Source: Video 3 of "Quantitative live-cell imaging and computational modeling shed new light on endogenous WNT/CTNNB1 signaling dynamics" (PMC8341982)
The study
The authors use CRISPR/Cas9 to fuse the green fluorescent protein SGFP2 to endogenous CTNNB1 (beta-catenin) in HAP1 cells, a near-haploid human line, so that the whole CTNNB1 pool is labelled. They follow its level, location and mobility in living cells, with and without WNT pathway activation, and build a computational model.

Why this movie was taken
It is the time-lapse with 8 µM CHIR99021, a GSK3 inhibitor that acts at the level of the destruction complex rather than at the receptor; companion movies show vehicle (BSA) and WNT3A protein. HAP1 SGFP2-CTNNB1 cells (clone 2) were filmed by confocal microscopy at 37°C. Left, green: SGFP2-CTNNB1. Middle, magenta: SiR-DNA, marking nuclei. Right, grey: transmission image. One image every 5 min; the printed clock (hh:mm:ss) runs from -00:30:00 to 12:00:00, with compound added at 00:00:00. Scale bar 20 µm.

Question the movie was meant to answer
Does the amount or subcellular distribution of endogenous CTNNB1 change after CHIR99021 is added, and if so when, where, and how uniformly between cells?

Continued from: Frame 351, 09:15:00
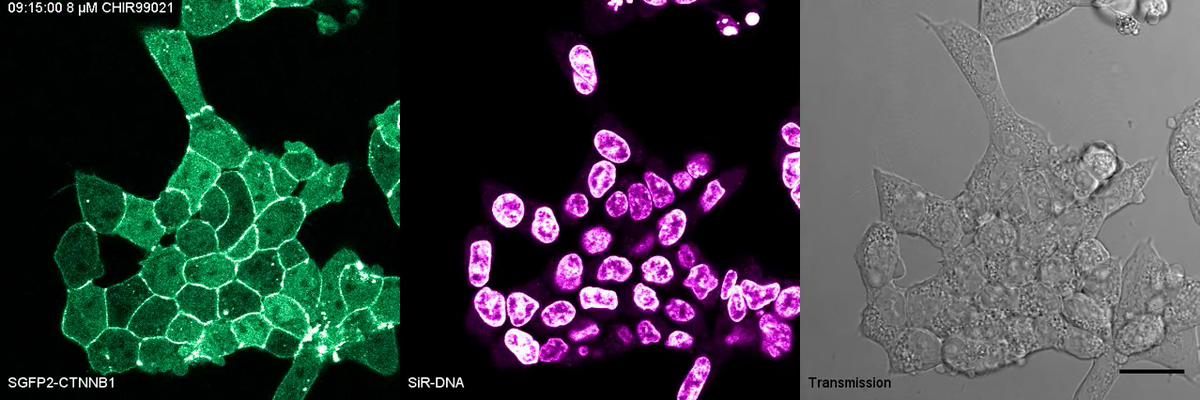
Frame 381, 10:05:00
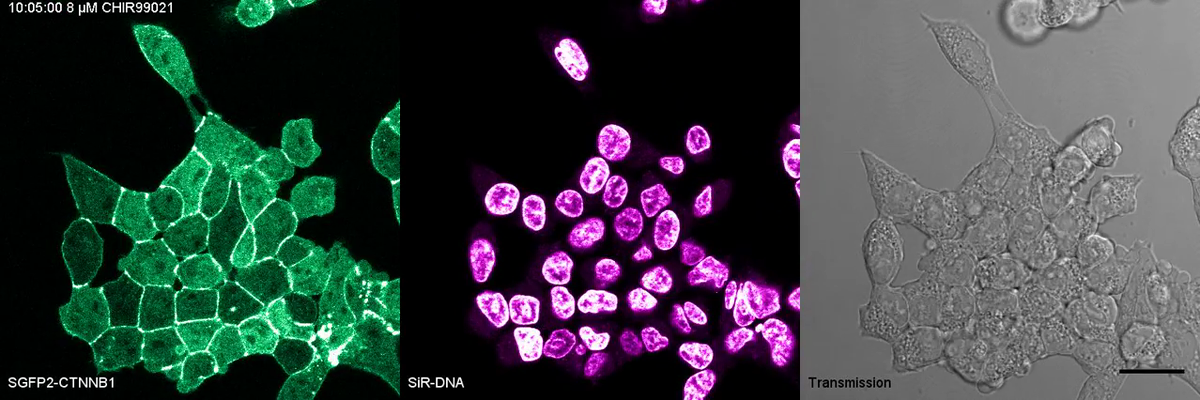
The typical free CTNNB1 level stays high and steady, with bright and dim cells side by side and nuclei level with or only slightly above cytoplasm. The activity is again adhesive and mitotic.

The stretched cell's short, CTNNB1-rich attachment is now being pulled open. It is continuous until about 09:45; a hole then appears by 09:50–09:55 just above the CTNNB1 line, and by 10:05 the cell is held by two thin strands across a wider gap as its body tapers. Continued pulling probably splits the attachment, while CTNNB1 stays concentrated at the feet of the strands.

The separate upper cell, already in mitosis with GSK3 inhibited, goes on to divide. It is a sphere with an irregular condensed chromosome cluster at 09:20, lifts out of focus by 09:25–09:40, and a smaller body with compact DNA returns by 09:45–09:50. That is about 40 minutes after its chromosomes became free. Segregation itself is not seen. On the colony's upper right flank, crowded cells spread outward and two blurred, overlapping nuclei separate into focus, without condensing.

A small, textured nuclear profile appears by 09:55–10:05 where the central nucleus had faded, favouring vertical movement over loss.

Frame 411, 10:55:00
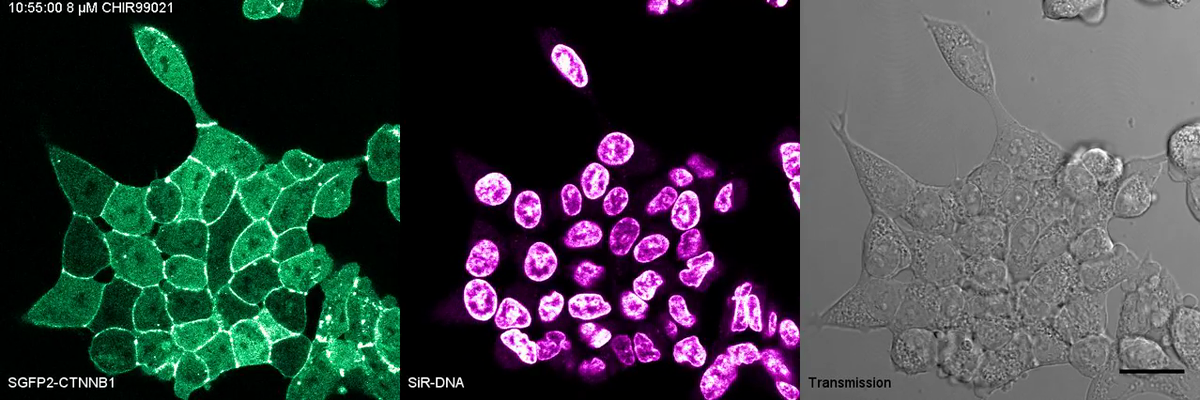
Free CTNNB1 stays high in the typical cell, with SGFP2 haze increasingly uneven between neighbours and no strong nuclear enrichment. The cells keep remodelling adhesions around this pool.

The stretched upper cell recovers its attachment. The hole narrows from about 10:30, with the strands still separate at 10:45, and by 10:55 one short, CTNNB1-rich band spans the neck. Local cadherin re-engagement probably reseals it, perhaps as tension eases. On the left flank, the outer cell draws in and largely closes the enclosed space, while the cell below sends a pointed process outward.

In contrast, the right-hand group parts from the central colony. A slit opens by 10:15 and widens to a clear gap by 10:25, though the cells at its outer end touch again at times. The group's nuclei become narrow and parallel without mitotic condensation, suggesting compression or stretching. Farther up, a thin process reaches the separate cell beyond the right flank, without an evident mature junction yet.

The small central nuclear profile enlarges into a full interphase nucleus, supporting vertical movement.

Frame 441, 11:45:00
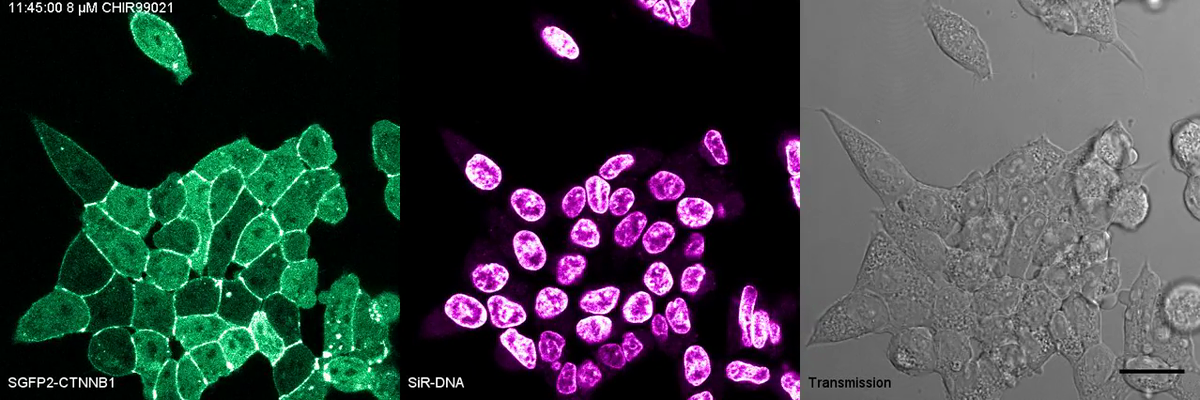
Free CTNNB1 remains high in the typical cell, while bright and dim neighbours have diverged further. Sustained tension meanwhile finally breaks the upper cell's link to the colony. The resealing proves temporary. The CTNNB1-rich band shrinks to small bright spots by about 11:20–11:25 and a thin connection by 11:30–11:40, and by 11:45 the cells are apart. Both sides then recoil: the upper cell shortens but keeps bright CTNNB1 at its trailing tip, probably remnants of the cadherin complex, and the colony's protrusion collapses. The nucleus there, round at 11:35, is narrow and oblique by 11:45, probably reshaped as its cell retracts. Slow thinning followed by fast recoil suggests the junction was under load.

Neighbouring contacts stay CTNNB1-lined, so the failure is local. On the upper right flank, cells spread outward and nuclei come into focus, while the right-hand group remains separate. One lower central nucleus briefly shows a deep cleft at 11:10–11:20, then appears single and smooth, favouring transient folding or overlap over division.

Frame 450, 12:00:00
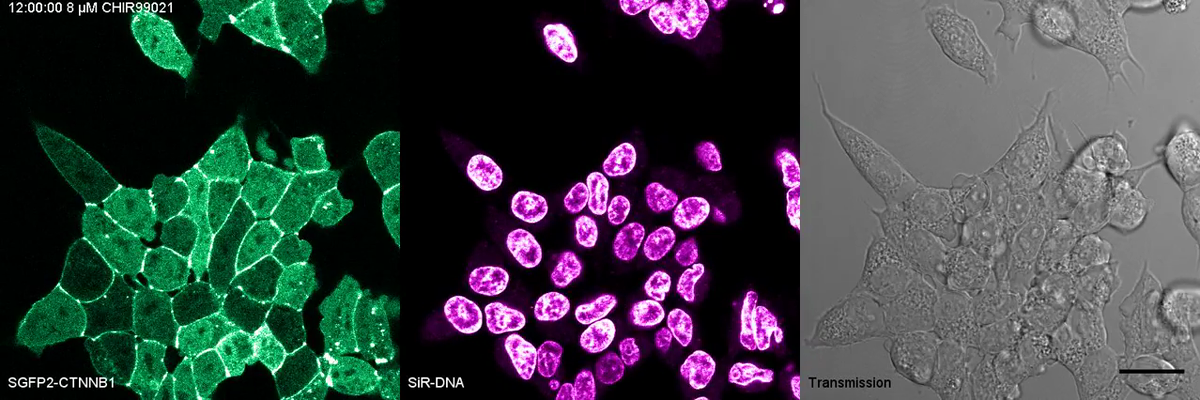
Free CTNNB1 ends twelve hours of GSK3 inhibition still high in the typical cell, but the cells no longer share one level. The brightest tenth of nuclei now carry at least three times the SGFP2 signal of the dimmest tenth, against about one and a half times at 03:15, and each cell's cytoplasm follows its nucleus. Nuclei are level with or marginally brighter than cytoplasm, apart from dark patches inside that are probably nucleoli, so CTNNB1 has lost its exclusion without becoming strongly nuclear.

The colony cell that recoiled after the upper link broke quickly spreads again. Thin spikes leave its edge by 11:50, and by 12:00 they have become a broad, pointed protrusion. Its narrow nucleus is rounded by 11:55 without condensing, so the deformation was reversible and probably followed cell shape and tension. Rebuilt protrusive activity, presumably actin-driven, replaces retraction within minutes.

Beside it, cells on the upper right flank draw apart, opening a notch with small CTNNB1-positive pieces at its margin, perhaps retracting processes or cell parts entering focus. Farther down this flank, one nucleus bends into a comma, probably under crowding. Elsewhere CTNNB1 still lines contacts, so the enlarged free pool coexists with a persistent, locally exchanging junctional pool.

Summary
In untreated HAP1 cells, CTNNB1 is mostly the adhesive pool at cell–cell contacts. From other work, the destruction complex keeps free CTNNB1 low by GSK3-dependent phosphorylation and degradation. At -00:30 the contacts are bright, the cytoplasm is dim and the nuclei are darker.

After CHIR99021, free CTNNB1 first leaves its baseline at about 00:15–00:25 and then climbs steadily for roughly six hours. Nuclei gain faster than cytoplasm, drawing nearly level by about 03:15. This long ramp fits synthesis outrunning impaired degradation. From about 06:20 the typical cell changes little, but neighbours diverge: some brighten, others dim.

Junctional CTNNB1 persists throughout. Contacts break and re-form as cells pull on one another, and the tip cell's link to the colony breaks by 11:45. Mitosis also continues, most clearly in the central cell from 03:25 to 04:25.

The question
The movie answers this well for one field. Amount and distribution both change: free CTNNB1 rises in cytoplasm and nucleus while contacts stay lined. Compare -00:30, 03:15, 06:20 and 12:00. Nuclei go from clearly darker than cytoplasm to level or marginally brighter, a loss of exclusion rather than strong concentration.

Nearly all cells respond, fairly evenly at first. The brightest tenth of nuclei exceed the dimmest tenth about 1.4-fold at 03:15 but more than threefold at 12:00.

The BSA companion movie stays flat, so imaging alone does not cause the rise. In the pooled single-cell plots, DMSO is flat too. There 8 µM CHIR99021 raises median cytoplasmic signal about 2.4-fold and nuclear signal nearly fivefold by 12:00, with nuclear-cytoplasmic ratio going from about 0.5 to just over 1. Saturated contacts prevent measuring the junctional pool, and TCF/LEF target activation is not shown.

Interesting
1. *CHIR99021 sustains the pool, whereas WNT3A does not.* In the WNT3A movie the rise begins at a similar pace, peaks near 05:30–06:00 and falls to about half by 12:00. Blocking GSK3 probably bypasses feedback that restrains receptor signaling or restores the destruction complex; AXIN2, for example, is both a target gene and a negative regulator (PMC5040342). Ligand loss is an alternative. The difference is clear, the cause untested. Test by re-adding WNT3A late and by removing AXIN2 or RNF43/ZNRF3.

2. *Neighbours diverge in free CTNNB1 after 06:20.* Nucleus and cytoplasm vary together, and nuclear SGFP2 does not rise with SiR-DNA brightness, so real differences in cell level are likely, though thickness may contribute. Causes could include synthesis, residual degradation, drug handling or cell-cycle stage. Test with z-stacks, a volume marker, lineage tracking and a cell-cycle reporter.

3. *Contacts are lost for different reasons despite a large free pool.* The upper cell's new contact lasts until it rounds for mitosis at 09:05–09:15. The tip cell's attachment opens by 09:55, reseals by 10:55 and snaps by 11:45, apparently under load. Free CTNNB1 may not limit adhesion. Vehicle-treated cells also open gaps, so this is not evidence of a drug effect. Test with labelled cadherin and traction-force microscopy.

4. *Mitosis is at most slightly slow.* Four cells take about 30–45 minutes from free chromosomes to anaphase or two bodies, against 30–35 in two BSA-treated cells. In other human cells CHIR99021 modestly delays anaphase and leaves some chromosomes unaligned (PMC1976608). Numbers here are too small to tell. Time many mitoses in 3D, and with WNT3A.

